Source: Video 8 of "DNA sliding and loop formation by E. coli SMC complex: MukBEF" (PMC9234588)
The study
The author uses single-molecule TIRF microscopy with purified proteins, no cells, to test how MukB, its partners MukE and MukF, and ATP act on DNA.

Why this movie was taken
It belongs to the experiments adding components one after another. Lambda DNA (48.5 kbp) is attached by both ends to a PEG-coated coverslip and stained with Sytox orange. It was first incubated with 10 nM MukB at 50 mM NaCl; then MukE, MukF and ATP-Mg2+ were flowed in from a perpendicular direction. The camera records two spectral channels side by side: the bright right half shows the DNA; the dark left half is presumably the far-red channel for Cy5-labelled MukB (not labelled in the frames; whether the red laser was on is not stated). Camera pixels are 96 nm, so the frame is about 49 µm wide if not rescaled. The file has 45 frames; no clock or frame interval is given.

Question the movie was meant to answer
What happens to the shape and compaction of MukB-incubated DNA when MukEF and ATP are flowed in?

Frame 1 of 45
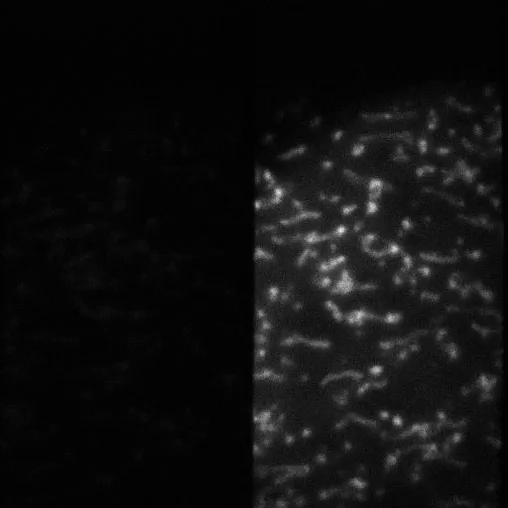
MukBEF is the E. coli SMC complex that helps organise the chromosome. MukB dimerises through its hinge, and long coiled coils connect the hinge to ATP-binding heads. The kleisin MukF bridges the heads and recruits MukE, and the ATPase cycle engages and releases the heads. In other work MukB alone condensed nicked circular plasmid but not linear DNA in gel assays, and adding MukEF released part of the MukB from linear DNA on beads (PMC8934648). Adding MukEF and ATP to this linear lambda DNA could therefore either tighten or loosen it.

The DNA starts in mixed states. A few molecules lie as slack strands about 4 to 6 µm long, against roughly 16 µm of contour for lambda DNA, so they have length to spare for bending or looping. Most others are short, under about 2 µm, or gathered into dots and knots, where Sytox orange reports more DNA per area. MukB may have made these clusters, but closely spaced tethers, single-end attachment or overlapping molecules would look similar, and no MukB-free frame is available for comparison. The strands do not bow in a common direction, so strong sideways flow is not evident yet.

The faint pattern in the presumed MukB channel repeats DNA shapes, such as the bright cluster and a long strand. It may be Sytox bleed-through, so it cannot establish where MukB sits.

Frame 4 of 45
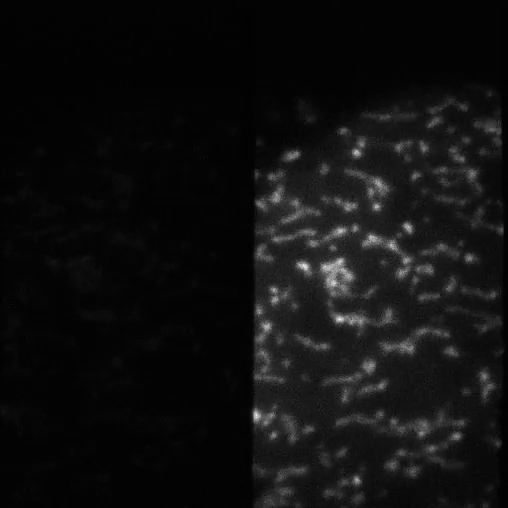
The tethered DNA is still mobile and has not undergone a net change in compaction. Strands bend and straighten between roughly fixed ends from one frame to the next, as expected for slack DNA driven by thermal motion. Near the centre, a hooked molecule opens into a broad arc and stays open, while a neighbouring strand briefly seems to join it and then separates again, more likely overlap than a stable bridge.

Several dense spots from the first frame prove changeable: the pair above the centre spreads into a curved strand, so at least some of these were transient coils or folds rather than DNA locked together by MukB. The large central cluster persists but rearranges internally, which fits either loosely bridged DNA or several crowded, overlapping molecules.

Strands bow in different directions, so there is still no clear sign of sustained flow or of MukEF and ATP having arrived. The presumed MukB channel remains too faint to show binding or release.

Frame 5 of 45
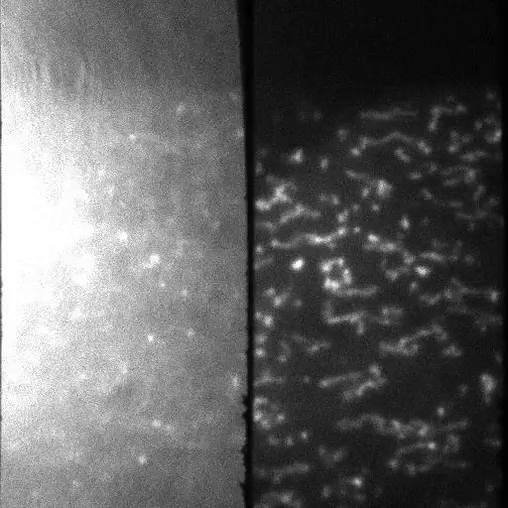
MukB is sitting on the DNA in small clusters, now that its channel has become readable. That half brightens within one frame, including where no DNA is tethered, while Sytox signal barely changes. This probably means the red laser came on, so the earlier faint pattern was mostly bleed-through. A wave of labelled MukB in solution is less likely, since only MukE, MukF and ATP are said to be flowed in, but haze from free or surface-stuck Cy5-MukB may contribute.

Outside the glare on one side, nearly all of the brightest Cy5 spots lie on Sytox-stained DNA, about 90%, where scattered spots would hit DNA about 20% of the time. They are many times brighter than the earlier bleed-through from the same amount of DNA, so chance overlap and bleed-through cannot explain them. Many bright DNA patches still have no matching spot, so dense DNA is not simply DNA rich in MukB clusters.

The DNA remains loose: the central cluster opens into a ring-like outline, and an arched strand above it now links two spotted ends. Neither net compaction nor a common bowing direction marks MukEF arrival.

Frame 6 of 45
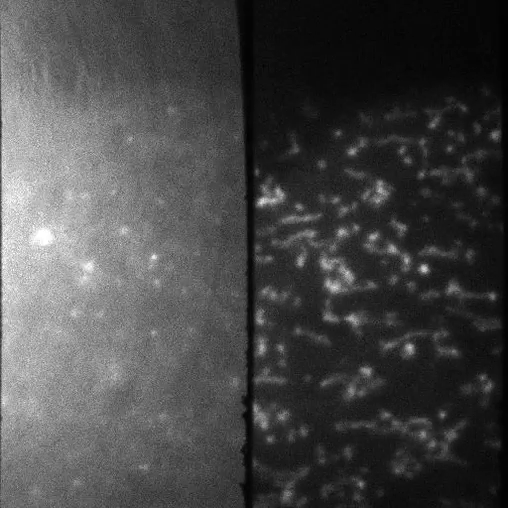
Cy5-MukB stays on the DNA while the haze around it drops sharply. The haze falls by almost a third in the strip without tethered DNA as well, yet the far-red signal riding on the DNA keeps the same strength relative to Sytox. This fits bleaching of surface-stuck dye or settling of the red illumination just after it came on; free protein leaving with the buffer is possible. It gives no sign that MukEF and ATP strip MukB from DNA.

Several small MukB spots stay close to their earlier positions, almost all of them on DNA, though some are dimmed. The clearing also exposes a large bright spot on the path of the long strand above the central cluster. The strand has only modest Sytox signal there, so this is probably a MukB aggregate, either bound to the strand or stuck to the glass beneath it. Glare covered that area before, so its arrival time is unknown.

The DNA changes in both directions: the ring-like central cluster partly fills in and a long strand above it shortens, while the bright dot beside that cluster dims and elongates. Such mixed changes fit thermal motion, without net compaction or a common flow-driven bow.

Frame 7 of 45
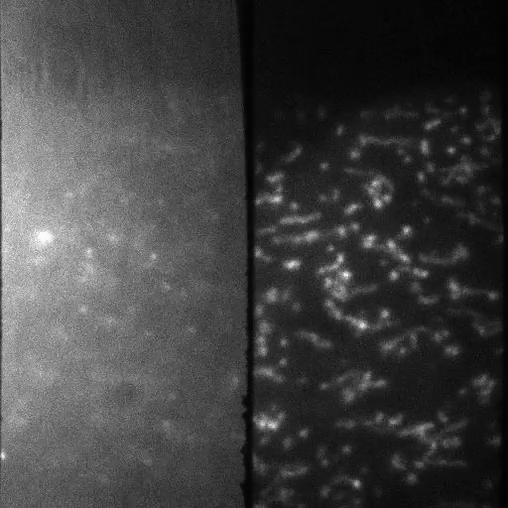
The DNA is still loosely folded, and some of its densest points come apart within one frame, so MukB is not holding these folds rigidly. A compact spot right of the central cluster is replaced by two weaker patches, and the dot below a long arched strand loses its bright core. The rounded cluster above centre opens into a ring, while the bent strand beneath the central cluster becomes a continuous arc. Elsewhere DNA gathers: a short elongated patch left of the central cluster tightens into a bright spot. These opposite changes favour thermal refolding, perhaps with weak, short-lived MukB bridges, over general compaction or release.

The presumed MukB channel dims further. Several small spots fade or vanish and a few appear elsewhere, while the large probable aggregate stays put. Exchange or movement of MukB could explain this, but bleaching and focus could contribute, so loss caused by MukEF and ATP remains unproven. Strands still share no bowing direction that would mark flow.

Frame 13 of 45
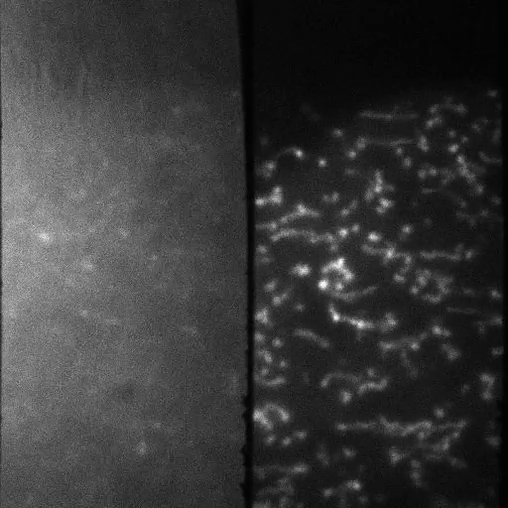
The DNA is still refolding between its tethers, and MukB has not locked it into a stable compact form. Several dense patches loosen: the knot near the lower left opens into an arch, and the tangle below centre resolves into an arc, a separate strand and a dot, so it was probably several overlapping molecules. To the right of the central cluster, a patch that had been compact one frame earlier spreads into an open loop.

The central cluster alternates between ring-like and partly filled shapes in the same place, while its brightest points shift around the rim. This suggests slack DNA held at persistent anchor points, with folds or weak MukB contacts forming and dissolving along it. Strands still bow in opposite directions, so neither flow nor a MukEF and ATP effect is evident.

The probable MukB aggregate stays fixed on the path of the long strand and loses about half its signal, while the haze falls by about a fifth. Gradual fading in place favours Cy5 bleaching, though slow protein loss remains possible. MukB has not left the DNA altogether, because far-red signal still follows the DNA shapes at about twice the strength of the bleed-through seen before the red signal appeared.

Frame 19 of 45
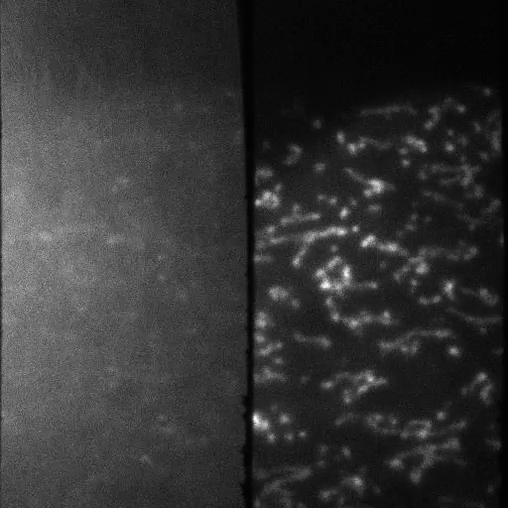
The DNA keeps refolding between its tethers, with no net compaction or release. The central cluster stays ring-like, loosens into a disordered tangle, then re-forms its ring in the same place, so its shape is probably set by lasting anchors or crossings. To its right, the open loop collapses within one frame, and a bright node stays at nearly the same spot for most of the interval. This could be a longer-lived MukB-supported fold, but slack DNA gathering at a tether would look similar. The compact spot left of the cluster stretches in the last frame into a thin leg that reaches the long strand above, so its DNA is not clamped shut. No common bowing direction marks flow.

The probable MukB aggregate has fallen to about a third of its first clear level, still in place. Weaker far-red features align with the long strand above the central cluster and with neighbouring DNA. Only part of this can be Sytox bleed-through, since the DNA-shaped signal is about twice what the same DNA gave before the red signal appeared. The rest is probably DNA-bound MukB, so some MukB is still on the DNA.

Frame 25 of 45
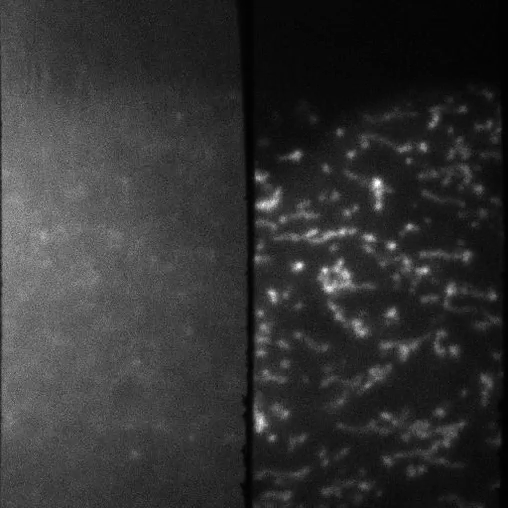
The tethered DNA is still rearranging without compacting as a population. The short leg that had reached the long strand above the central cluster draws back within about two frames into a compact spot near its lower end. The same DNA was gathered there through most earlier frames, so this is a return to its usual state, not a new lasting fold and not a strand that snapped. Slack gathering at a tether explains it; a weak MukB-held fold that opens now and then remains possible.

The central cluster fills in, becomes disordered, then returns to a ring, again favouring persistent anchors. The arc beneath it and the arch to its lower right stay mostly continuous until the last frame, when gaps divide both. That could be light-induced breakage, known for intercalated DNA, but slack moving out of the thin illuminated layer is equally possible.

Single MukB spots are now weak, apart from the remains of the large aggregate, but the far-red signal that follows the DNA has almost stopped falling and remains about twice the early bleed-through. Some MukB therefore probably stays bound. No shared bowing direction marks flow or MukEF and ATP arrival.

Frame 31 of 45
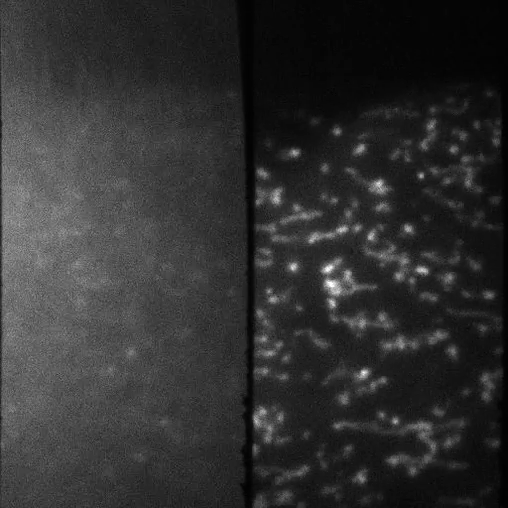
The tethered DNA is still being reshaped by thermal motion, with no lasting compaction or release across the population. The arc beneath the central cluster is continuous again as an angled strand, and the arch to its lower right re-forms. This makes the breakage I suggested for both unlikely: slack had probably moved out of the thin illuminated layer.

The central cluster opens at its top, closes into a ring, then gathers toward its left side, so it is not tightening steadily. To its right, DNA alternates between open curves and small loops, while a nearby straight strand becomes patchy. The compact spot left of the cluster persists but briefly splits or elongates, which fits slack at a tether or a loose MukB-held fold.

A few far-red spots still lie on DNA and are several times too bright to be bleed-through, so they are probably small MukB clusters. The densest DNA, the central cluster, has no comparably bright one and carries no more MukB signal for its DNA than its neighbours, which argues against MukB as the main thing holding it. Strands still show no common bowing, so MukEF and ATP arrival cannot be timed.

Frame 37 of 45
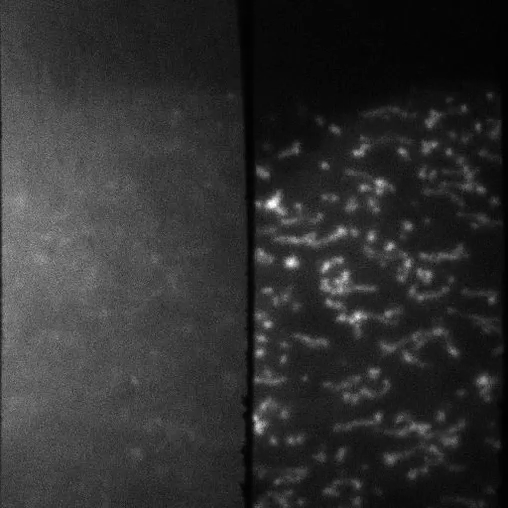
The tethered DNA still folds and unfolds reversibly, with no sustained compaction or release across the population. The central cluster switches from a left-sided mass to a ring, then to a filled tangle, before keeping a ring outline over the last four frames while bright points shift around its rim. Lasting anchors or crossings could set that outline while the DNA between them stays mobile; MukB bridges are possible but not required.

The compact spot left of the cluster gives way to a loose curved strand, shortens again and ends as a bright dot, as expected for slack gathering reversibly near a tether and not for a firm MukB clamp. Near the channel divider, DNA similarly passes from a hook to scattered patches and then a dense knot, while the long strand above the cluster stays extended.

Individual far-red spots come and go, so exchange, movement and blinking of Cy5-MukB cannot be told apart. The far-red signal summed over the DNA holds steady above bleed-through, so there is no progressive loss of MukB here. Strands still share no bowing direction, so a MukEF and ATP effect remains undetected.

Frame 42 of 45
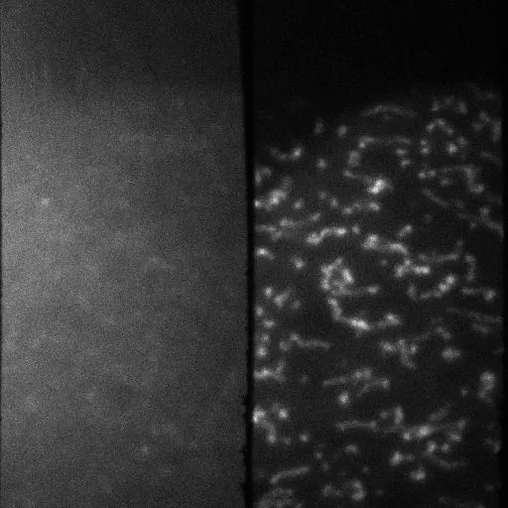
The DNA is still fluctuating reversibly between lasting anchors, and MukB, with or without MukEF and ATP, has not driven lasting compaction. The central cluster opens, tightens, collapses into a hooked mass, then recovers its ring within two frames, so the collapse was not a locked state. The arc beneath it keeps a dense node at nearly the same place in most frames while its arms bend. A crossing, surface contact or MukB-held fold could pin it.

The dot left of the cluster stretches into a short strand and shortens again, and the knot near the divider opens, curls and regathers, as expected for slack DNA. The long strand above the cluster loses much of its left part in the latest frame, but one frame cannot show lasting shortening.

The few far-red spots that remain lie on DNA. The clearest sits over only modest Sytox signal and is about ten times brighter than bleed-through there, so it is probably a small MukB cluster on DNA. Far-red signal still follows the DNA at about twice the early bleed-through, so MukB has not been stripped away. Nothing marks MukEF and ATP arrival.

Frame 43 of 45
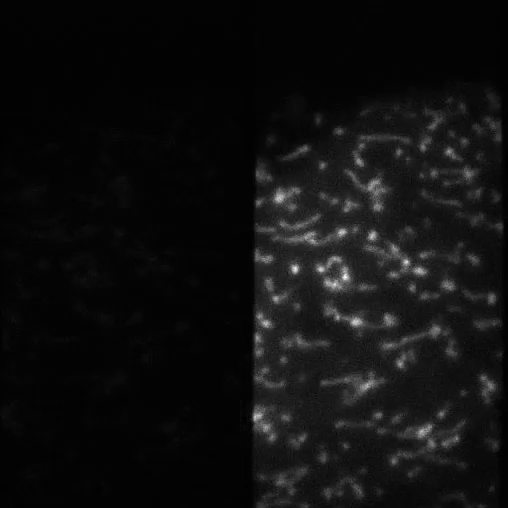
The tethered DNA keeps the same loose, mobile state, while the MukB readout disappears. The far-red haze and spots vanish together within one frame, yet Sytox-stained DNA stays about as bright. Simultaneous loss across the field, including where no DNA is tethered, points to the red laser being switched off, not to MukEF and ATP stripping MukB from DNA. What remains is a very faint copy of the DNA, including the central ring and the arc below it, at the same strength relative to Sytox as in the opening frames, so it is Sytox bleed-through.

The DNA-shaped part of the far-red signal falls by only about half in this step. The half that vanished needed red light, so it was probably Cy5-MukB still on the DNA up to the previous frame.

The long strand above the central cluster recovers its left part, so its shortening in the previous frame was transient. The ring persists and the arc keeps its dense node, while the bright cluster above centre spreads into branches. Lasting anchors with mobile slack still explain this best, without general compaction or a shared flow-driven bow.

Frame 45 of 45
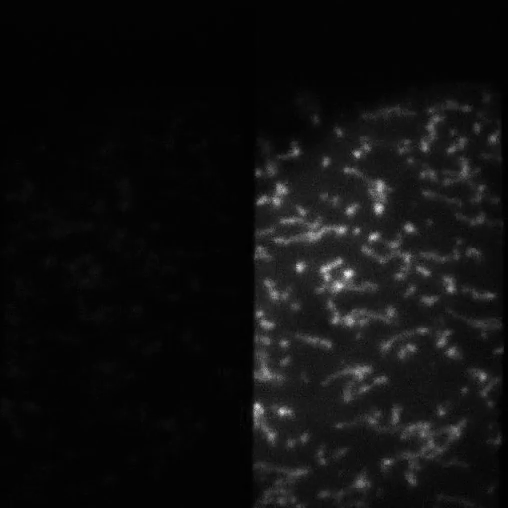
The DNA ends the movie as it began: slack, mobile and not compacted as a population. The central ring stretches downward until it appears to touch the arc beneath, then draws back into a gapped ring by the last frame, so that contact was passing overlap or a very weak bridge. The tangle lower down resolves into two separate strands, again favouring crossing molecules over a MukB-held knot. A straight strand nearby becomes patchy and then bows into an arch.

One extended strand near the top fades along its middle and leaves only short dots near its former ends. The same strand did this in frame 4 and was continuous again one frame later, so slack leaving the illuminated layer is more likely than breakage.

The MukB channel stays dark, so protein binding cannot be followed. Overall, these frames show neither progressive compaction nor general release: shapes one frame apart are about as alike as shapes at the start and end, so the mobile slack refolds fully between frames around fixed anchors. Without an identifiable arrival of MukEF and ATP, weak or earlier effects cannot be excluded, but any MukB contacts left the DNA largely flexible.

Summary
MukB dimers bind DNA, and MukF with MukE links their ATP-binding heads. In other work MukB alone condensed nicked plasmid but not linear DNA, and MukEF released part of the MukB from linear DNA (PMC8934648). The movie has no clock, so times are frame numbers.

From frame 1 to frame 45, the lambda DNA stays in one mobile, mixed state: a few strands reach 4 to 6 µm, with much slack, while most DNA lies in patches under about 2 µm, dots and tangles. Thermal motion bends strands and gathers or opens folds reversibly. Shapes one frame apart are about as alike as shapes 44 frames apart, so mobile slack refolds between frames around fixed anchors. The central cluster is dense in frame 1, ring-like in frame 19, a hooked mass near frame 40 and a ring again by frame 42.

The far-red signal appears at frame 5 and disappears at frame 43 across the whole field, so the red laser was probably switched on and off. The DNA-shaped pattern before and after is Sytox bleed-through. In between, most far-red spots lie on DNA and are far too bright for bleed-through, so they are probably MukB clusters. Haze and spots fade early, then level off; up to frame 42 the far-red signal following the DNA stays about twice bleed-through, so some MukB probably remains bound.

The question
This movie answers only partly. Patch lengths, DNA concentration and mobility show no trend, so there is no sustained compaction or general release across the population while it was filmed. Local compactions, as near frames 25 and 40, loosen or recover. Any MukB contacts, with or without MukEF and ATP, therefore left most of the DNA flexible.

The movie cannot show what MukEF and ATP did. No shared bowing marks their flow or dates their arrival, which could precede frame 1. Another movie of the study (video 6, conditions not known here) shows what such changes look like: strands bow together, then straighten and keep bright foci. A MukB-free state and a clear before-and-after comparison are missing. The early far-red fading (frames 6 to 19) could be bleaching, MukB loss or both, but complete removal of MukB is unlikely.

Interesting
1. The central DNA keeps recovering a ring. MukB could bridge it at a few points, but it carries no more MukB signal for its DNA than neighbouring strands, so crossing molecules or surface contacts are likelier. Confidence in the recurrence is high; in MukB's role, low. Test with sparse tethers, a MukB-free control and a high-salt wash.

2. MukB can sit on DNA without folding it firmly. The far-red signal following the DNA halves at once when the haze vanishes at frame 43, so about half of it was probably Cy5-MukB, yet the DNA stayed mobile. Likewise the spot left of the cluster, present from frame 3, opens into a leg at frame 19 and regathers. Confidence is moderate. Test by counting MukB per molecule and tracking mobility before and after MukB, then MukEF with ATP.

3. A large far-red spot in frame 6 lies on the path of the long strand, falls to about a third by frame 19, and leaves a weak remnant in the same place. It may be a MukB aggregate on the strand or the glass that bleaches. Confidence is moderate for an aggregate, low for how it fades. Test with DNA-free surfaces and varied red exposure, with and without MukEF and ATP.

